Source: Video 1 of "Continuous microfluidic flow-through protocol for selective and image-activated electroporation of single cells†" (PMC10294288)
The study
The authors build a flow-through chip in which cells are lined up by dielectrophoresis, classified by real-time image analysis, and carried to a small pair of electrodes (50 µm × 50 µm) where an electric pulse can be triggered by software after a set delay.

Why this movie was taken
To check the timing of the pulse against cell position. Human Jurkat T cells, stained either green (calcein AM, defined as targets) or blue (calcein violet AM, non-targets), are mixed 1:1 and flow at about 370 µm/s. Propidium iodide, a red poration indicator, is in the medium. The trigger that fires the pulse also drives an LED, whose red flash in the image marks the pulse. Single-panel colour fluorescence, 20× objective, 100 frames per second; printed clock 0.00 to 7.80 s, labelled slow motion 0.3x. The authors contrast-enhanced one frame. The white square probably marks the poration electrode, but it is unlabelled; the scale bar length is not stated.

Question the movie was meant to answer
When, if at all, is a pulse delivered relative to each cell's colour and position?

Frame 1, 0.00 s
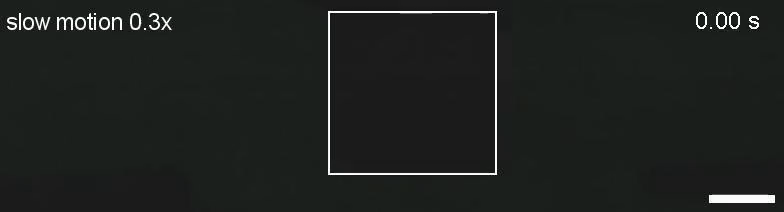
The system is a stream of human Jurkat T cells carried in single file over a small electrode pair, with software deciding which cells receive an electric pulse. Living cells take up calcein AM (targets) or calcein violet AM (non-targets), and their esterases cut the dye into a charged fluorescent form that an intact plasma membrane retains, so each label reports both identity and a sealed, metabolically active cell. A strong enough pulse charges the membrane until the lipid bilayer opens pores. Propidium iodide can then enter and brighten on binding nucleic acids, usually over seconds in other electroporation work. At about 370 µm/s, a cell crosses 50 µm in roughly 0.14 s, so it would probably leave before much propidium signal built up. The movie therefore tests pulse timing through the LED flash, which marks the trigger and does not itself show that a membrane has opened.

At 0.00 s the system is idle: no calcein-labelled cell lies inside the square, the probable poration electrode, or in the channel around it, and no LED flash appears. The dark medium fits propidium's weak fluorescence when unbound. The frame shows no pulse over an empty electrode, but cannot yet show whether the system tells targets from non-targets.

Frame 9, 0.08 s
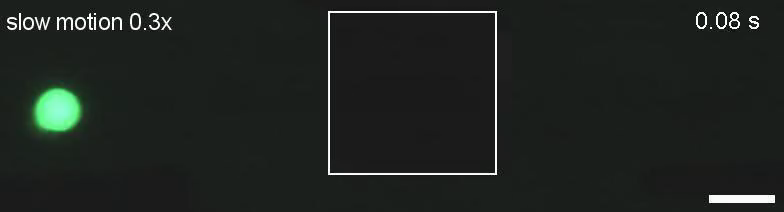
A target Jurkat cell is being carried by the flow toward the probable poration electrode, with no pulse delivered so far. Its leading edge appears upstream by 0.04 s, and the whole cell is in view by 0.08 s. Its strong calcein signal fills a rounded cell body, as expected of a living T cell whose membrane still holds the cleaved dye. No propidium signal is apparent, though bright calcein could hide a weak one.

If the square is the 50 µm electrode, the cell is about 14 µm across and moving at roughly 500 µm/s, faster than the quoted 370 µm/s. My earlier crossing estimate of 0.14 s would then shorten to about 0.1 s for this cell. It is still about 0.14 s from the square, so the absent LED flash fits a programmed delay. The software may already have classified it, but these frames cannot show that.

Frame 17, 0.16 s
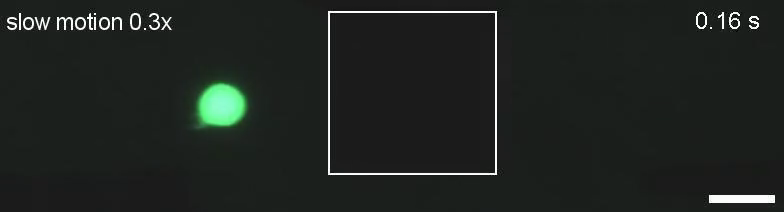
The flow carries the target Jurkat cell to within about 24 µm of the probable poration electrode, and still no LED flash marks a pulse. If the trigger is tied to position, the software is withholding the field until the cell is over the electrode. The calcein signal stays strong and sharply bounded, which fits a sealed membrane, and no propidium signal is apparent.

Taking the square as 50 µm, the cell moves at a steady 510–540 µm/s apart from one larger step between 0.10 and 0.12 s. That step is probably uneven frame timing rather than a burst of flow, because the pace is the same before and after it. At this pace its leading edge should reach the electrode near 0.20 s.

A faint wisp trails from the rear edge of the cell by 0.12 s. It may be a membrane protrusion or attached debris; a dye leak is less likely with the cell body still bright.

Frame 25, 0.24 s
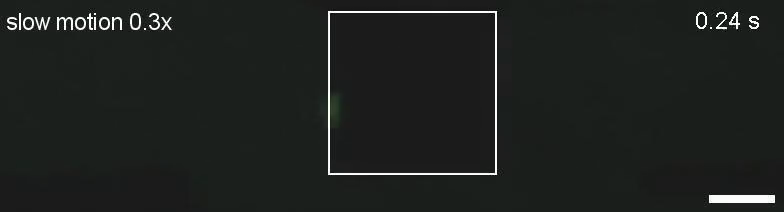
The flow carries the target Jurkat cell onto the probable poration electrode, with no LED flash at any 0.02 s step. At 0.20 s the cell is intact, brightly calcein-filled and about 3 µm short of the boundary. By 0.22 s its front is cut off along the electrode edge while the rear half stays just as bright, and by 0.24 s only a faint patch remains at the upstream edge, where its trailing part should be. The electrode metal is therefore very probably opaque and hides the cell as it passes. Sudden lysis is unlikely, because the signal is lost from front to rear along a straight line, no released calcein cloud appears upstream and no pulse is marked. A bright cell emerging downstream would settle it.

The cell covered about 21 µm between 0.16 and 0.20 s, roughly 530 µm/s. Its wisp kept the same place on the rear surface, which supports an attached protrusion or debris.

While the cell is hidden, neither calcein retention nor propidium entry can be judged, so the LED becomes the main evidence of a pulse.

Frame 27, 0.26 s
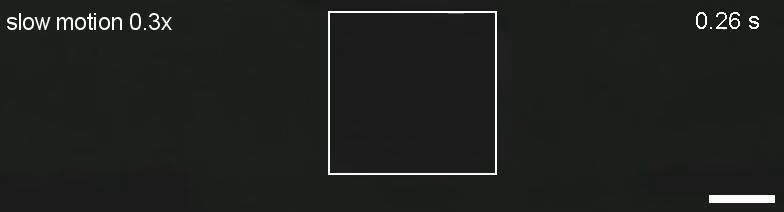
The target Jurkat cell is now probably fully hidden over the electrode, carried on by the flow. The last calcein signal at the upstream edge, seen at 0.24 s, is gone by 0.26 s, as expected once its rear passes behind the opaque metal. From the position of its rear at 0.22 s and a pace of about 530 µm/s, the cell's centre should lie about 18 µm past the boundary, approaching the middle of a 50 µm electrode. Here a pulse would act on the whole cell, yet no LED flash marks one at 0.24 or 0.26 s.

The system may still be within its programmed delay. Lysis remains unlikely, since no calcein cloud spreads into the surrounding channel, though dye released over the metal would also be hidden. If the cell keeps its speed, its leading edge should emerge downstream just after 0.30 s, still bright if the membrane has held its calcein.

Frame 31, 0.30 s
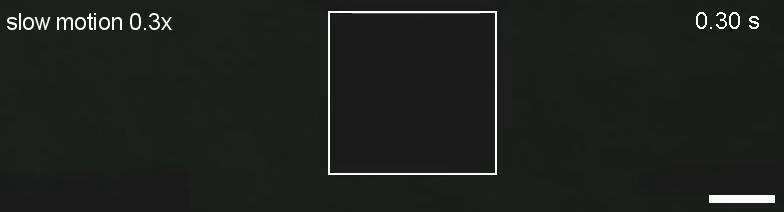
The system delivers its first marked pulse while the target Jurkat cell should be over the electrode. The LED flashes at 0.28 s, about 0.24 s after the cell entered view, and is off again by 0.30 s. At about 530 µm/s, the cell's centre would lie roughly 28 µm past the upstream edge, close to mid-electrode and with the whole cell over the metal. No other cell is visible in the channel, so this target is the likely recipient.

The flash also silhouettes a solid dark square filling the outline, which strongly supports an opaque electrode hiding the cell rather than lysis.

The field has probably charged the membrane, and if strong enough opened pores within microseconds to milliseconds, as in other electroporation work. This movie cannot yet show that: the cell is hidden, and the flash would swamp any propidium signal. No calcein has emerged downstream at 0.30 s; the cell's leading edge should only just be reaching that boundary.

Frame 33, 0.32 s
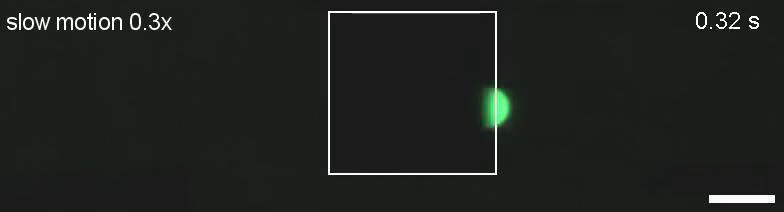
The target Jurkat cell has come through the pulse without bursting, and the flow is now carrying it out from behind the electrode. Its leading part appears at 0.32 s as a bright, smoothly curved front, cut off straight at the rear where the metal still hides the rest. This confirms that an opaque electrode, not lysis, caused the earlier disappearance.

The cell's front has moved about 58 µm since 0.20 s, roughly 480 µm/s. This entry and exit together place the cell about 28 µm past the upstream edge at the 0.28 s flash, so the pulse probably met it near the electrode's centre.

The exposed part keeps strong calcein signal, with no dye cloud around it, which argues against gross rupture but not against small pores, since calcein may leak slowly. No propidium signal is apparent only 0.04 s after the flash, probably too soon for much to accumulate, so poration remains unproven.

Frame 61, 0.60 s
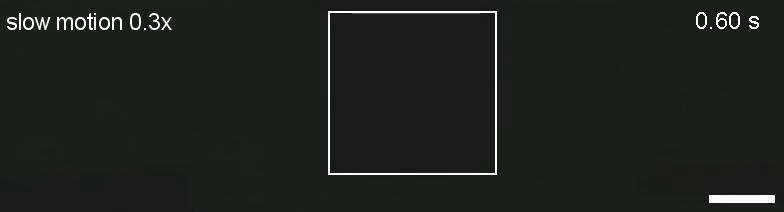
The flow carries the pulsed target Jurkat cell clear of the electrode and out of view, its membrane still holding calcein. The whole cell is exposed by 0.36 s, rounded and about 13 µm across, and it leaves no dye trail downstream. It is still bright when fully in view at 0.48 s, is leaving the field at 0.50 s and is gone by 0.52 s. Its total calcein signal is about 96% of that before the electrode, so gross rupture or marked swelling within 0.2 s of the pulse is unlikely. Small pores remain possible, because a saturated calcein signal could mask a slight leak. The propidium channel over the cell does not rise either, though bright calcein could hide an early entry.

The cell travels downstream at a steady 490 µm/s or so. The rear wisp is not apparent at 0.36 or 0.40 s; a small bulge on the leading side from 0.44 to 0.48 s may be the same protrusion after the cell rotated, or a new bleb.

From 0.52 to 0.60 s the channel is empty and no flash is seen, so the system shows no pulse without a cell.

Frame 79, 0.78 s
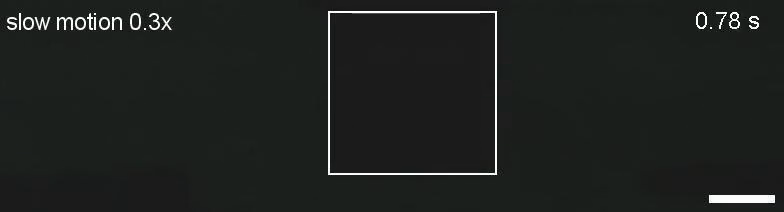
The system stays idle, with no labelled Jurkat cell in the channel and no LED flash from 0.60 to 0.78 s. No second cell has followed the first in the 0.74 s since it appeared. At about 485 µm/s, that puts the next cell at least 360 µm behind, several times the electrode's width. A gap of this size, probably set by a dilute suspension, leaves the first pulse little chance of having reached a second cell, but one gap does not establish the usual spacing.

The quiet period since the first cell left now exceeds the roughly 0.24 s between that cell's appearance and its pulse. This fits one pulse per detected target rather than a free-running generator, although a slower periodic pulse is not excluded. No calcein-bright fragments or propidium-positive debris remain around the electrode, consistent with the pulsed cell leaving whole. Selectivity is still untested, because no calcein violet non-target has appeared.

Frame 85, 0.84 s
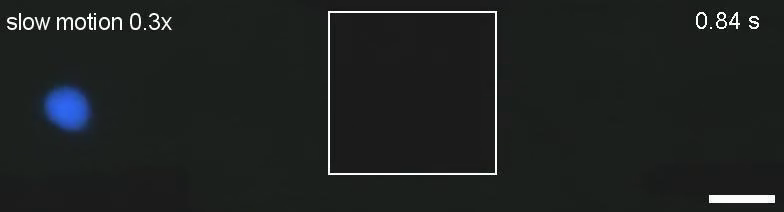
The system now faces its first selectivity test: a non-target Jurkat cell, bright with calcein violet, is riding the flow toward the electrode, and no LED flash marks a pulse. Its front enters at 0.80 s and the whole cell is in view by 0.82 s. It is about 13 µm across, much like the target, so size alone would probably not separate them and the software would have to rely on the dye. The retained dye and sharply bounded, slightly oval body fit a living cell with a sealed membrane, and no propidium signal is apparent.

The cell moves at about 540 µm/s, similar to the target on its approach, and trails it by 0.76 s, or roughly 370–410 µm. Its front is still about 70 µm from the electrode, so the absent pulse does not yet show rejection. At this pace it should reach the metal near 0.97 s. If it were treated as a target, the same 0.24 s delay would put a flash near 1.04 s, with the cell around mid-electrode.

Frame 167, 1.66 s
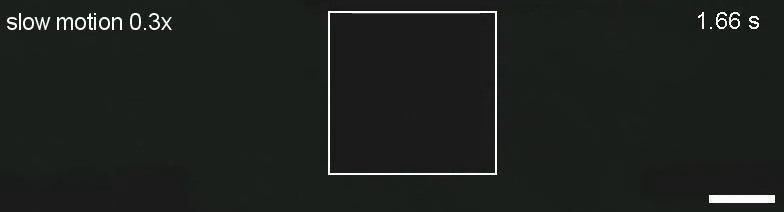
The system lets the non-target Jurkat cell cross the electrode without a pulse, the first sign that it discriminates by dye. The cell meets the metal at 0.98 s, is hidden by 1.02 s and shows its front again at 1.08 s, so its centre passed mid-electrode near 1.04 s, just when the target's timing would have placed a flash. No LED flash appears at any 0.02 s step of the crossing. One target and one non-target could still differ by chance, and a flash falling wholly between steps would be missed.

The spared cell also serves as an unpulsed comparison. It keeps about 98% of its calcein violet signal across the electrode, much as the pulsed target kept about 96% of its calcein, so the target shows no dye loss clearly beyond that of a cell simply carried past. A small point shows on the spared cell's surface downstream, so such projections need no pulse.

The cell leaves at 1.30 s, and from 1.32 to 1.66 s the channel is empty with no flash, which again fits a system idle without cells.

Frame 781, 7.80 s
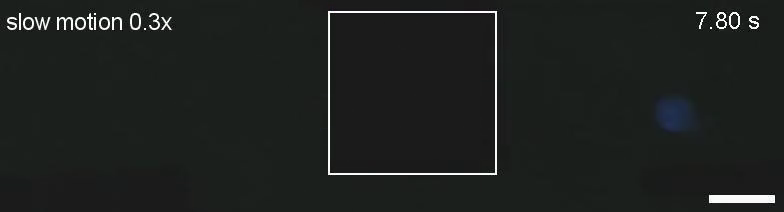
The system repeats its choice on nine more Jurkat cells: five targets each receive one LED flash (3.00, 4.72, 5.46, 5.80 and 6.64 s), and four non-targets cross mid-electrode near 2.11, 4.53, 5.34 and 7.65 s with none. Four of these targets were probably 22–24 µm past the upstream edge when pulsed. The one pulsed at 5.80 s moves at only about 320 µm/s and was about 5 µm past the edge, its calcein glow still showing there during the flash. A fixed delay from a nearby detection point would probably explain this, because a slow cell covers less ground before the pulse.

At 4.72 and 5.46 s a non-target was about 90 and 70 µm downstream of mid-electrode, so any field reaching it was probably weak.

Pulsed targets keep 96–104% of their calcein signal and unpulsed non-targets 95–98% of theirs, with no rise in the propidium channel, so neither rupture nor poration is shown. Propidium entry into U-937 cells was followed over seconds after a 220 µs pulse (PMC5910485); these cells leave within 0.2–0.45 s. The last non-target is dim from its entry at 7.44 s and already carries its leading point, so the electrode caused neither.

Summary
The flow carries eleven Jurkat cells over an opaque electrode, and the software pulses those it classes as calcein AM targets. The first target entered view by 0.04 s, was hidden by 0.26 s, met a flash at 0.28 s near mid-electrode, and emerged bright at 0.32 s. Six targets receive six flashes, at 0.28, 3.00, 4.72, 5.46, 5.80 and 6.64 s. Five non-targets cross mid-electrode near 1.04, 2.11, 4.53, 5.34 and 7.65 s with no flash. Spacing is irregular: two targets follow non-targets by only about 70–100 µm. Pulsed targets keep 96–104% of their calcein signal and unpulsed non-targets 95–98% of theirs, which argues against gross rupture, though the calcein signal is saturated. No propidium rise is seen. Poration remains unproven, because cells leave within 0.2–0.45 s of the pulse, before propidium would probably accumulate.

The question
The movie answers selectivity clearly: every target gets one flash, and no non-target is flashed while over the electrode. At 4.72 and 5.46 s a non-target was nearby, but already about 90 and 70 µm downstream of mid-electrode. It also answers position, by interpolation while the metal hides the cell. Five of six targets were about 22–28 µm past the upstream edge of a 50 µm electrode, near its middle. The fifth, at 5.80 s, was only about 5 µm past the edge, and its glow is visible there during the flash. Timing is known to about 0.02 s, and distances assume the square is 50 µm.

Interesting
1. The fifth target travels at about 320 µm/s, against roughly 470–540 µm/s for the other targets. All six pulses fit a delay of about 0.1 s from a point some 25 µm upstream of the electrode, so a slow cell is pulsed early and its field exposure may differ. I am moderately sure, since one cell carries most of the evidence. The second non-target is also slow (about 370 µm/s), perhaps because such cells ride nearer a channel wall. Measuring each cell's speed and depth, with propidium followed downstream, would test this.

2. Non-targets vary about sevenfold in total calcein violet signal. The dim ones, near 2.11 and 7.65 s, are dim from entry, so the electrode did not cause it. They also look smaller (about 10 against 12 µm), but size alone seems too little. Esterase activity, dye loading, prior leakage or focus could contribute, so I am unsure. Flow cytometry with a viability dye would help separate these.

3. Small projections appear on both pulsed and unpulsed cells. The first target's wisp and the third target's tail are present before their pulses, and two spared non-targets carry points. They are therefore probably protrusions, blebs or debris that predate the field. A later leading bulge on the first target may be its wisp after rotation. Membrane and actin labels would distinguish them.

